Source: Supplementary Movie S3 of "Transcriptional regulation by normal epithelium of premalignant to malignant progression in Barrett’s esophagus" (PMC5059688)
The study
The authors grow dysplastic and normal human esophageal epithelial cells together or separately, and compare gene expression, proliferation and motility to learn whether the two cell types influence each other. The cell lines are CP-D (from high-grade dysplasia of Barrett's esophagus) and EPC-2 (esophageal squamous keratinocytes), both hTERT-immortalized.

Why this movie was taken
It is the representative motility recording of the co-culture, seeded at 1:1; companion movies show each line alone. CP-D cells stably express GFP (green) and EPC-2 cells stably express the red fluorescent protein FP635 (red), so colour identifies cell type. Nuclei are stained with Hoechst 33342 (blue). Single panel, fluorescence microscopy with a 20× objective. Imaging began after 24 h of co-culture, one frame every 5 min for 1 h; the printed clock runs from 0 to 60 min. Scale bar 50 µm.

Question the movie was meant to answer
How do the two cell types move when they share a dish, in terms of speed, distance from the starting point and directionality?

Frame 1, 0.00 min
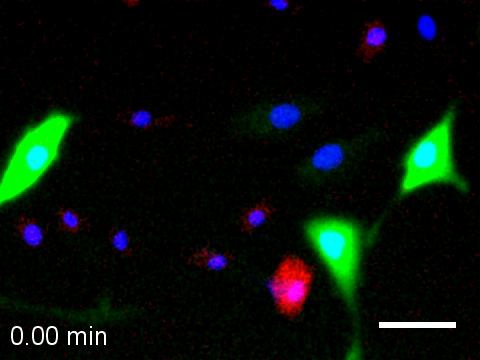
Two human esophageal epithelial lines share this dish after 24 h together: CP-D, from high-grade dysplastic Barrett's esophagus and expressing GFP, and EPC-2, normal squamous keratinocytes expressing FP635. Epithelial cells generally crawl by polymerizing actin at a leading edge, gripping the substrate through integrins, and contracting the rear with myosin. Neighbours can alter this through contact or secreted factors, so the experiment asks how fast, how far and how straight each type moves in mixed company.

At the start the culture is sparse, leaving most cells free substrate to crawl on. The bright CP-D cells are well spread: one is a spindle more than 70 µm long whose lower end reaches the edge of the view, and two are angular with tapering processes joined by a thin strand. These shapes suggest polarity, but one frame cannot tell a front from a retracting tail. Two other CP-D cells express little GFP, yet share the large nuclei, about 17–22 µm long, and a faint GFP-bearing process enters from a cell whose own nucleus cannot be identified. EPC-2 nuclei are mostly smaller, about 11–14 µm, with faint, patchy FP635 close around them; their thin margins probably extend farther than the reporter shows. One strongly expressing EPC-2 cell is compact and lies close to a CP-D cell; beside its nucleus sits a dimmer Hoechst-stained wedge of uncertain origin. One nucleus, about 16 µm long, has no detectable reporter, so its identity is open.

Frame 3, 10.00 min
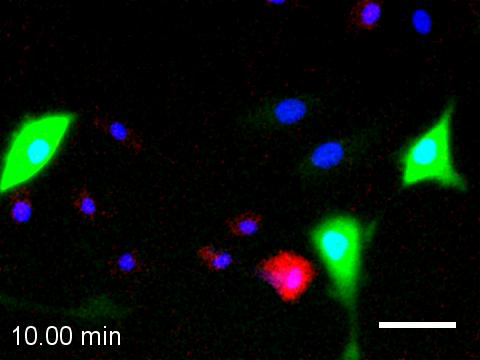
The EPC-2 cells are crawling quickly while the CP-D cells mostly stay put and remodel their edges. Five of the small EPC-2 nuclei travel about 14–17 µm in 10 min, roughly 1.5 µm/min, whereas CP-D nuclei shift at most about 5 µm, some 2 µm of it shared between them in the first 5 min and so probably stage shift. EPC-2 speed is uneven: one cell moves under 4 µm. Neighbouring cells head in different directions, so this is individual crawling rather than a shared stream.

The CP-D spindle keeps its upper tip in place, draws in its lower end by a few µm and widens, probably through myosin contraction as adhesions release. One EPC-2 cell moves up to that end at the same time, its visible FP635 margin closing from about 11 to about 1 µm, but contact-triggered withdrawal is only a guess, since the end was already drawing in before the gap closed. The thin strand between two CP-D cells fades until its middle is hardly detectable. The bright EPC-2 cell first tapers behind, then pulls that tail in and broadens as its nucleus advances about 8 µm, consistent with rear retraction. Ten minutes is too short to judge directional persistence.

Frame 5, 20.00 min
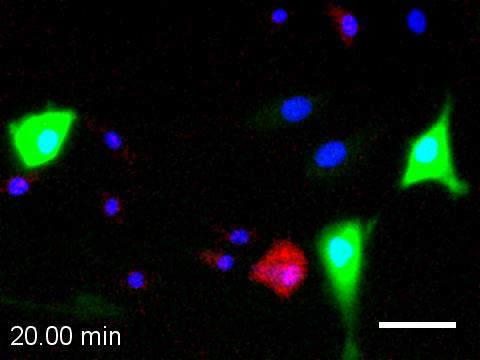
The dysplastic spindle is now changing place as well as shape. Between 10 and 15 min the CP-D cell lets go of its lower end, which recoils about 20 µm while the upper corner stays anchored; its nucleus moves about 6 µm toward that corner in the same step and 3 µm more by 20 min. Adhesion failure under stored actomyosin tension would explain so abrupt a collapse. The EPC-2 cell below had its visible margin within about 1 µm of the spindle before the collapse, so its arrival could have triggered the release, but one such coincidence cannot show that. It then follows the retreating edge, advancing about 17 µm, mostly in the first 5 min, and is again within 1–2 µm of the CP-D margin by 20 min. By then a small protrusion appears on the former spindle's upper edge, perhaps a new front.

Other CP-D nuclei move only about 1–5 µm, whereas EPC-2 nuclei range from 2 to 17 µm. One EPC-2 cell near the nucleus of unknown identity roughly doubles its pace and elongates, so speed also fluctuates within a cell. The bright EPC-2 cell spreads and extends a point away from its CP-D neighbour, while its nucleus shifts only about 3 µm: edge remodelling need not carry the cell body along.

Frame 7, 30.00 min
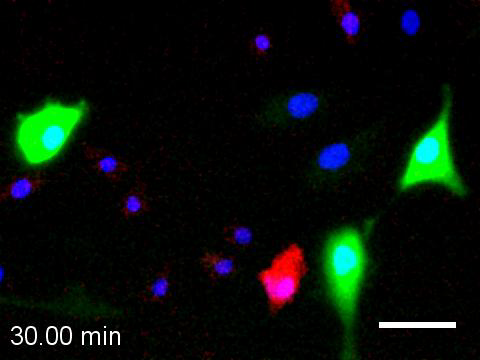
The EPC-2 cells are alternating between runs and pauses. Four weakly labelled cells travel about 14–20 µm, most holding roughly one heading though one turns by about 45°, and three move faster in the second 5 min, the quickest at about 2.6 µm/min. The other weakly labelled EPC-2 nuclei shift only about 1–3 µm overall, but two of these are reversals rather than rests: the cell beside the unidentified nucleus goes about 4 µm and then 5 µm back. The one below the former spindle edges up about 4 µm until its FP635 margin abuts that CP-D cell at 25 min, then backs off about 6 µm and opens a gap of roughly 5 µm by 30 min. Contact inhibition of locomotion could explain a reversal right after apposition, but so could ordinary turning.

The bright EPC-2 cell pushes out a thin process by 25 min, and its nucleus then moves about 8 µm that way, consistent with protrusion followed by contraction.

The former CP-D spindle is now polarized: its upper corner advances about 9 µm, its opposite side retracts about 4 µm, and its nucleus follows by 4 µm. The front is therefore that corner, rather than the small upper-edge protrusion I suggested, which persists without leading. Another CP-D cell shifts about 6 µm toward its long process, suggesting the process still grips the substrate.

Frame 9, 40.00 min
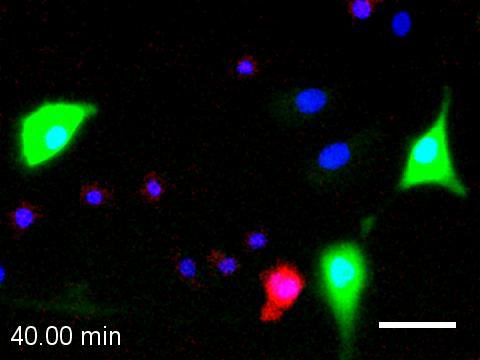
Most EPC-2 cells are now running at once, while the CP-D cells still creep. Six weakly labelled EPC-2 nuclei travel about 12–23 µm; one other moves 10 µm and another hardly at all. Headings still differ. The cell that had abutted the former CP-D spindle heads away from it, accelerating from about 1.3 to 2.5 µm/min and widening the gap to about 20 µm. A second EPC-2 cell draws nearer that CP-D cell, then turns away over the last 5 min. Only the first departure follows a visible apposition; the second cell's detectable margin stays about 12 µm short, so it adds little support for contact inhibition of locomotion unless an unlabelled protrusion reached farther.

The bright EPC-2 cell swaps protrusions, from upper lobe to a side process and then a lower lobe, while its nucleus moves only about 2 µm. Probably no Rac-driven front lasts long enough to polarize it.

The former spindle extends the same corner about 6 µm and briefly puts out a side corner, withdrawn by 40 min. The lower CP-D cell's nucleus moves 8 µm toward its long process as its opposite end retracts, leaving behind the corner that had faced its CP-D neighbour. That corner remains as a patch, joined by faint GFP both to the retreating body and, through the thin strand, to the neighbour, so it is probably a stretched attachment rather than a free fragment.

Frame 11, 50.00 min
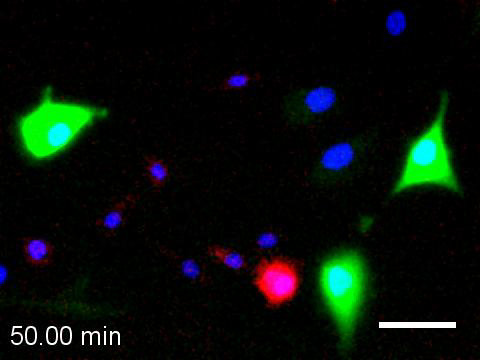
The EPC-2 cells now spread over a wide range of speeds. The two that left the neighbourhood of the former CP-D spindle keep going at about 2 µm/min, ending 19–22 µm farther on, although both curve. Such persistence suggests a stable front; it fits contact inhibition of locomotion for the cell that had abutted the CP-D cell without proving it. Two others move about 10–11 µm, and three clustered by the bright EPC-2 cell move only about 2–7 µm, one of them stopping abruptly after its earlier run. Another leaves the field.

The bright EPC-2 cell withdraws its lower lobe within 5 min and then rounds up, its nucleus shifting about 4 µm. Contraction without a dominant front would explain this.

The former spindle lengthens its leading corner by about 7 µm, but between 45 and 50 min also sends a thin process about 8 µm from its upper edge while its rear draws in by 6–8 µm. Its nucleus moves only about 3 µm, so two protrusions may be competing. The lower CP-D cell's nucleus advances another 6 µm while the patch it left stays put. The faint links from the patch to both CP-D cells weaken almost to background, favouring a piece now left on the substrate, though an undetectably thin tether remains possible.

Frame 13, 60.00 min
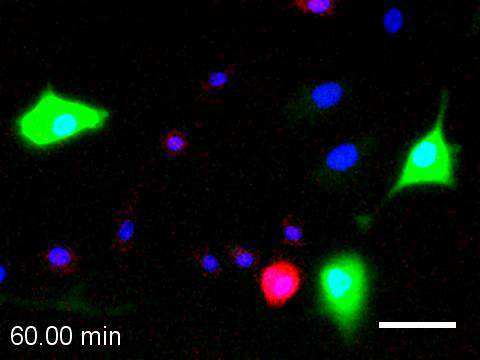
The EPC-2 cells keep switching between slow and fast states: the three slow cells near the bright EPC-2 cell now advance about 7, 13 and 17 µm, while one of the fast crawlers drops to under 1 µm/min in the last 5 min. Another covers about 22 µm at a steady pace while its heading swings by nearly 40°, so in this cell speed persists better than direction. An FP635-bearing cell is back at the upper border, probably the one that had left. The bright cell extends a lower lobe, withdraws it within 5 min and stays compact, its nucleus moving under 1 µm, again consistent with contraction outweighing protrusion.

The former CP-D spindle broadens both protrusions as its rear retracts about 8 µm; its nucleus shifts 7 µm between them, so neither front has won. The lower CP-D cell's nucleus stalls at about 1 µm while its long process shortens by about 7 µm, so that process is no longer pulling the body along. The right-hand CP-D cell extends a faint strand back toward the stationary patch, which the lower cell's retracting corner left behind, perhaps regrowing along a retraction fibre.

Over the hour, averaged over each track, weakly labelled EPC-2 cells move at about 0.4–1.7 µm/min and CP-D cells at about 0.2–0.5 µm/min. This field alone cannot show whether co-culture causes the difference.

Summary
Each cell crawls by extending a front, gripping the substrate and contracting its rear; these two lines run that cycle differently. Weakly labelled EPC-2 cells travel in fast runs broken by pauses and reversals, the quickest 5 min steps reaching about 2.5–3 µm/min. CP-D cells creep, spending much of the hour remodelling their edges. The CP-D spindle releases and retracts its lower end between 10 and 15 min, polarizes toward one corner by 30 min, then splits its effort between two protrusions from 50 min. The lower CP-D cell shifts toward its long process until 50 min, leaving behind the corner that faced its CP-D neighbour, then stalls and shortens the process. The right-hand CP-D cell reshapes its corners yet goes nowhere. The bright EPC-2 cell keeps making short-lived protrusions and is compact by 50–60 min. One EPC-2 cell reaches the spindle before its collapse, abuts it at 25 min, reverses and keeps going, which fits contact inhibition of locomotion without proving it; a second turns away without visible contact.

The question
In this field EPC-2 moves faster and usually farther. Averaged over each track, weakly labelled EPC-2 cells move at 0.4–1.7 µm/min (median about 1.4) and CP-D cells at 0.2–0.5. Four weakly labelled EPC-2 cells end about 60–85 µm from their starts, others only 18–26 µm, and the bright one about 9 µm. CP-D cells end about 0–31 µm away. Directionality does not follow speed: some EPC-2 cells run fairly straight, while one reverses and ends only 22 µm away after about 100 µm of travel; three CP-D cells drift slowly but straight. The unlabelled nucleus also drifts slowly and straight, 22 µm, and could belong to either line, since nuclei without visible reporter also occur in the EPC-2-alone movie. The companion movies show the same contrast without mixing: about 0.9–2.1 µm/min (median 1.7) for labelled EPC-2 alone and 0.3–0.7 (median 0.5) for CP-D alone. Co-culture is therefore not needed for EPC-2 to outpace CP-D. EPC-2 is somewhat slower here than alone, but one field each, with 5–15 tracked cells per line, cannot establish an effect.

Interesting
1. A weakly GFP-expressing CP-D cell moves about 30 µm along a nearly constant heading, while the brightest EPC-2 cell barely travels. A reporter burden is an unlikely general reason: in the EPC-2-alone movie the two brightest tracked cells move at 1.8 µm/min, like dim ones. The bright cell here is probably in another state, with low confidence from so few examples. Track many cells, regress speed on reporter level, and swap the fluorophores between lines.

2. One EPC-2 cell abuts the former spindle, then leaves persistently. Contact inhibition is plausible, and in other cells mixed-type repulsion can depend on EphB2, as in fibrosarcoma cells meeting epithelial cells [PMC6589087]. Confidence is low, because there is one visible contact, random turning is common, and weak FP635 hides the margins. Use a membrane marker or phase contrast, compare turning after EPC-2/CP-D and EPC-2/EPC-2 encounters, and disrupt Eph or cadherin signalling.

3. The bright EPC-2 cell becomes compact, its FP635 area falling from about 790 µm² at 20 min to 580 µm² at 60 min. This could be excess contractility, early mitotic rounding or stress, perhaps from Hoechst and illumination; no condensed chromosomes are resolved, and a dim Hoechst-stained wedge stays beside its nucleus throughout. Confidence in the compaction is high, in its cause low. Image longer with a chromatin reporter and a death marker, with and without Hoechst, and inhibit ROCK.

